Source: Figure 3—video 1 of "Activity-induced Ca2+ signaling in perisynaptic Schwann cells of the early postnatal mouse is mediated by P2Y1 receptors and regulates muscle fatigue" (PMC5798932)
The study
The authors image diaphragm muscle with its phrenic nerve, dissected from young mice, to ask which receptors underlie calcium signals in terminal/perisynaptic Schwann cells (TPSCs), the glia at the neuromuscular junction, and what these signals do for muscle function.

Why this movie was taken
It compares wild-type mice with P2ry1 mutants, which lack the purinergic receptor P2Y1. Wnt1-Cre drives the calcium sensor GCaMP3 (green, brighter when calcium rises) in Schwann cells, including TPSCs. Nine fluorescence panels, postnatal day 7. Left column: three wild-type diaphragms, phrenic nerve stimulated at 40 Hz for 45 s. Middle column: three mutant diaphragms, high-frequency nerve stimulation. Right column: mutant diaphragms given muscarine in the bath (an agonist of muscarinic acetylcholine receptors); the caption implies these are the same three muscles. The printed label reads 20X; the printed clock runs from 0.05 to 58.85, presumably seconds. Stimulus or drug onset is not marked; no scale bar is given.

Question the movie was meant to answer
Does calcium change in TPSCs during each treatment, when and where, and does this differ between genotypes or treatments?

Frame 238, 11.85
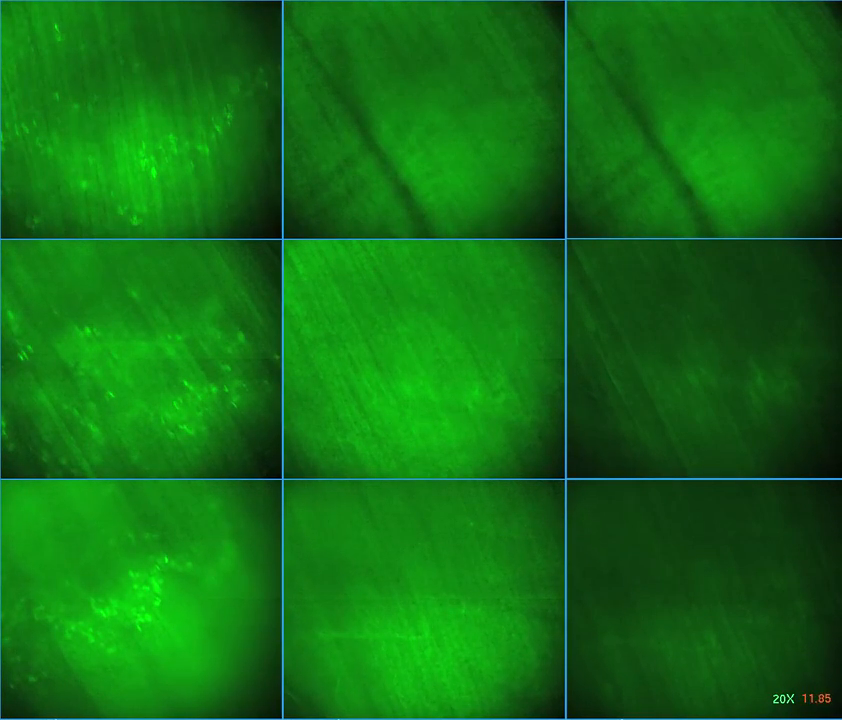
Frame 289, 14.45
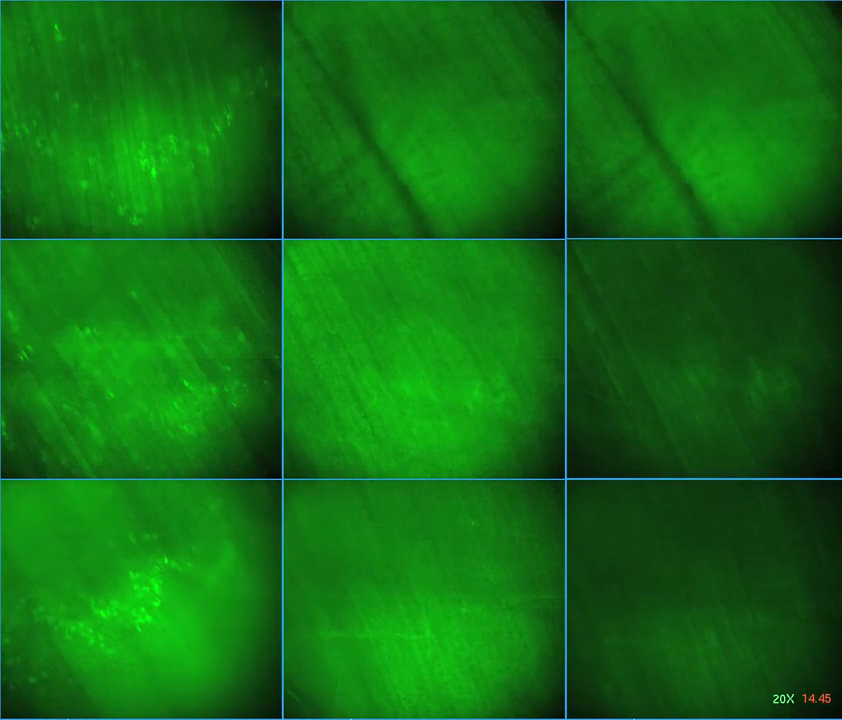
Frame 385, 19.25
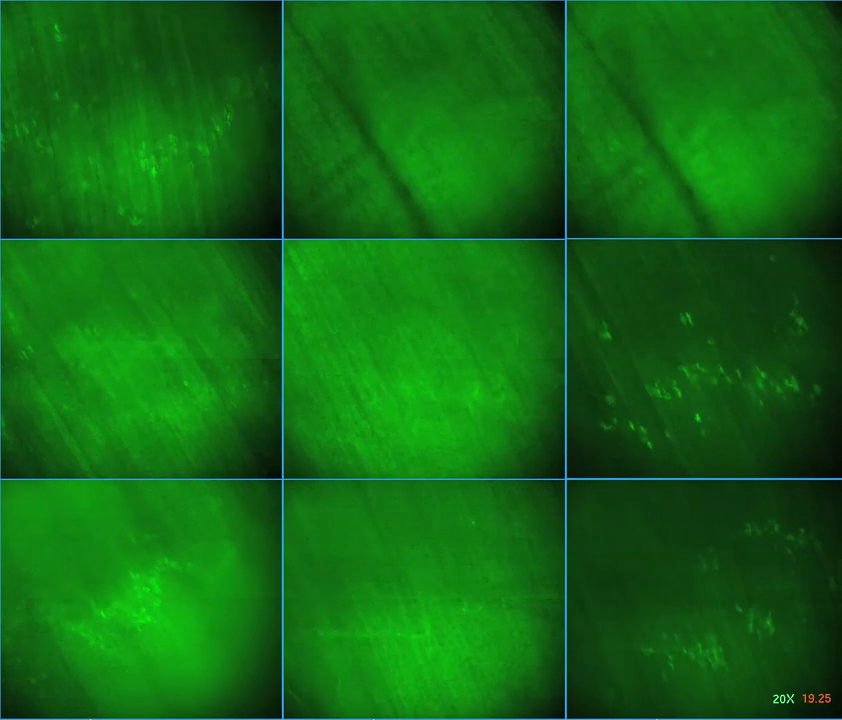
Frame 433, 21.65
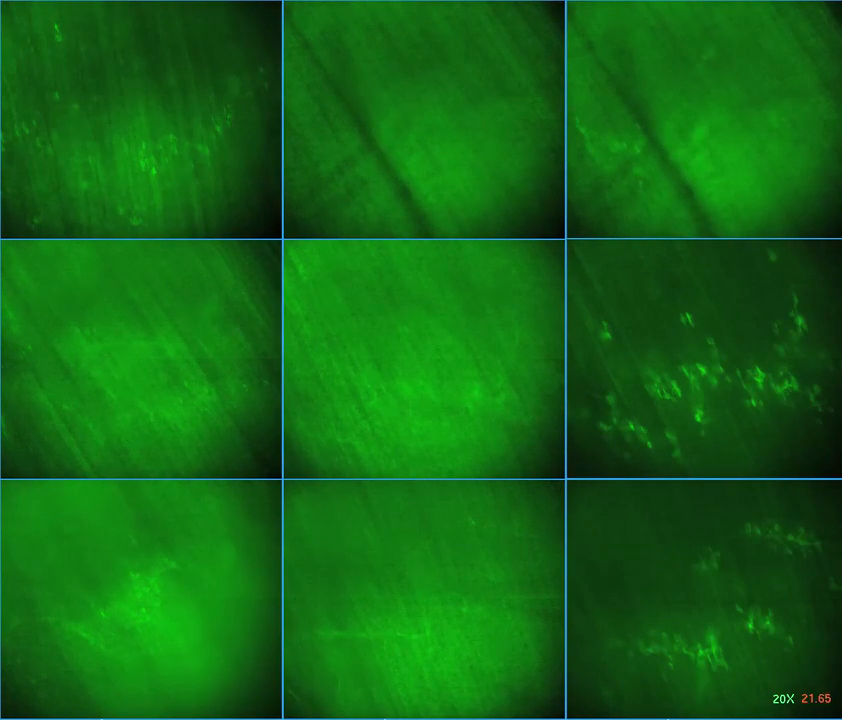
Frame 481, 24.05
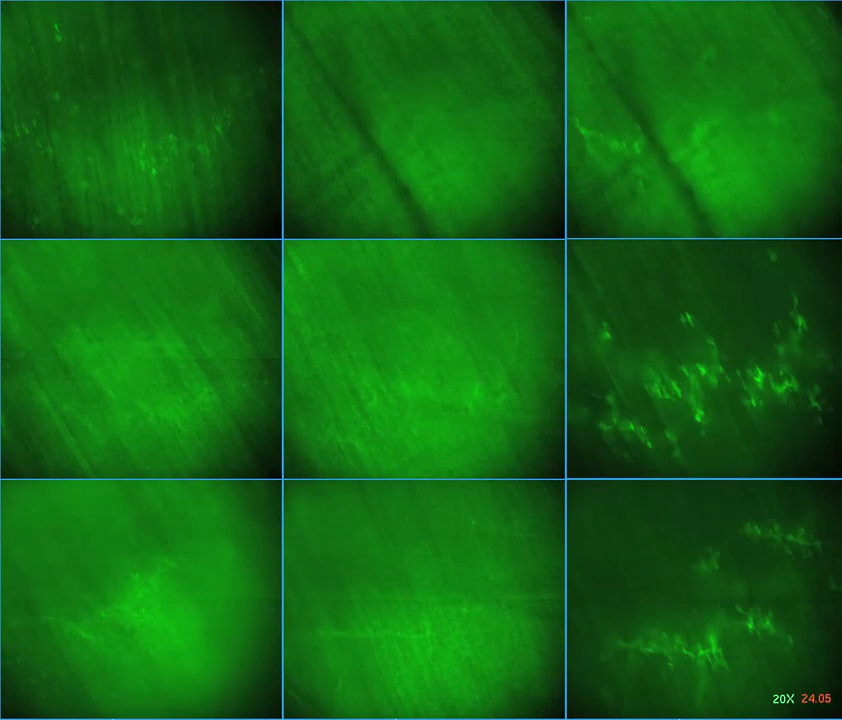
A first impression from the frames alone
Mutant TPSCs answer bath muscarine strongly but not the acetylcholine released by a 45-s nerve train. Frames: no active band forms in any stimulated mutant, while all three light up in muscarine and all three wild types light up within seconds of the train. At least the lower mutant moves at train onset and slips back near its end, so its nerve drove the muscle. Knowledge: terminals release acetylcholine, and muscarinic receptors can couple to store release. Inference: the large nerve-evoked signal needs P2Y1. The puzzle is why working muscarinic receptors are not visibly recruited by endogenous acetylcholine. Acetylcholinesterase, receptors placed away from release sites, or the high dose of bath drug could each explain it. Firing is less certain in the upper and middle mutants, and muscarine in wild type is not shown.

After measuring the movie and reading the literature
Cholinesterase may explain why mutant synaptic glia stay silent
In three of three muscles lacking the P2Y1 receptor, the glia at nerve-muscle contacts lit up with bath muscarine but gave no prompt response to nerve stimulation; the source paper already reports this and attributes it to enzymes that destroy acetylcholine, since blocking them let the glia respond.

Terminal Schwann cells cap the nerve-muscle contact and normally raise calcium when the nerve fires. The first reader noticed that in mice without P2Y1 these cells answer bath muscarine but not the acetylcholine the nerve itself releases, and asked why.

The tests that would settle the cause cannot be run on this movie: no muscarinic blocker, no cholinesterase blocker and no electrical recording is shown. What the movie can show is whether the silence is real.

It is, for a prompt response, in three of three mutant muscles. I took the sites that responded to muscarine and measured the same sites during the train. None of the 56 sites gave the fast rise that wild-type sites gave; median changes were about one grey level against 20 in wild type, no different early on from random places in the muscle. Choosing sites by their response makes the muscarine and wild-type counts partly circular, so I also searched whole fields: 41, 42 and 26 bright patches appeared in the wild types soon after onset, and 0, 0 and 0 in the mutants. Planted signals show the limit: a single cell answering at less than about 10-30% of its muscarine strength could be missed, though a shared response above 1-3% could not.

Two measurements complicate the picture. In one of three mutants a band becomes visible late in the train. Most of this is fading muscle background, but a small residue, about 5% of the muscarine response, remains above chance. It follows the fading closely and is missing in the other two. And nerve firing is supported only indirectly: brightness changes at train start and end in three of three mutants and no muscarine panel, but only one of three wild types shows the end change.

The source paper reports the same contrast (n = 7 mutants) and tests the explanation. With neostigmine, mutant cells responded to the nerve (n = 3), and wild-type responses grew. Endplate potentials and cholinesterase staining are similar between genotypes. Figure 7 again shows stimulated mutant glia silent, though some respond to raised potassium. I found no test of which acetylcholine receptor carries the restored response, so a nicotinic share remains possible.

The other movies contain no mutant glia, and one wild-type panel is a recording already used in Figure 2 video 1.

Verdict: real, read correctly apart from the late visible band, and already reported and explained in the source paper.

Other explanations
1) Nerve failure in mutants. For: no electrical trace; the off-change proxy is present in only 1 of 3 wild types that clearly fired, so it is not a necessary sign of firing. Against: on- and off-changes in 3 of 3 mutants and 0 of 3 muscarine panels; displacement in the lower mutant; normal EPPs in other mutant muscles. That the dimming reports muscle activity is inferred; its dependence on train length in Fig 2 video 2 supports it. About 4%.

2) Receptors sparse or away from release sites. For: raised by the paper, citing Darabid 2013. Against as sole cause: neostigmine suffices in 3 of 3 mutants. About 35% as contributor, 8% sole.

3) Weak cholinergic response present but hidden. For: late residual in 1 of 3 mutants (+1.65 grey, p 0.0004) and 39 late patches there. Against: follows dimming (r 0.98), no prompt onset, unrelated to muscarine amplitude (rho -0.02), and site residual absent in 2 of 3. A single cell responding at under 10-30% of its muscarine amplitude could be missed. About 8% calcium.

4) Bright background hides signals. Against: WT with similar background show about 20 grey, and injected signals are recovered. Under 3%.

5) Mutation changes muscarinic signalling. WT muscarine also gives 100% (Fig 3D). Unlikely; amplitudes not compared.

6) Bath muscarine acts indirectly. Axon-branch Schwann cells also respond; atropine largely blocks the drug, which does not separate direct from indirect. About 10%.

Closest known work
PMC5798932 (source, opened): the nearest paper; same observation, same question, and the neostigmine experiment. Also has WT P2Y1 antagonist and WT muscarine. Not found in it: neostigmine plus atropine in mutants, muscarine dose series.
PMC8733319 (opened, passages): review; muscarinic agonist or ATP triggers TSC calcium waves, BChE sits on the TSC, and one alpha7 pathway is engaged by endogenous ACh only when both cholinesterases are blocked. Same principle, but for ACh release rather than TPSC calcium in P2ry1 mutants.
PMC10224840 (opened, only reference-list matches): purinergic review, no direct test read.
Darabid 2013 and Petrov 2014: known only as cited in the source; two searches aimed at them did not return them.
What is left as new: nothing on the main finding; only a pixel check that the middle mutant's visible band is mostly unmasking.

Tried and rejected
- Band in the stimulated middle mutant as a calcium response: whole-mask contrast flat while background fades; site residual tracks dimming. Not fully excluded.
- Late patch counts in mutants (5, 39, 2): not taken as responses because fading fibre texture also raises local contrast (streaks along fibres in the a check map), but I did not sort them one by one.
- First registration of the upper mutant failed (shift at search limit); replaced in a check, and its a check values are not used.
- First off-break metric (peak acceleration) was unreliable: weak in the lower mutant (0.39, quiet SD 0.23) and large near the end of the middle muscarine panel (0.96). Replaced by slope windows with a quiet-period null.
- Fig 2 video 1 as an independent WT repeat: same recording.
- Train-locked dimming as a new finding: source (autofluorescence, BHC, defocus, out-of-focus calcium) cannot be separated; one search gave leads only, none opened.
- One lower muscarine site overlaps the clock digits.

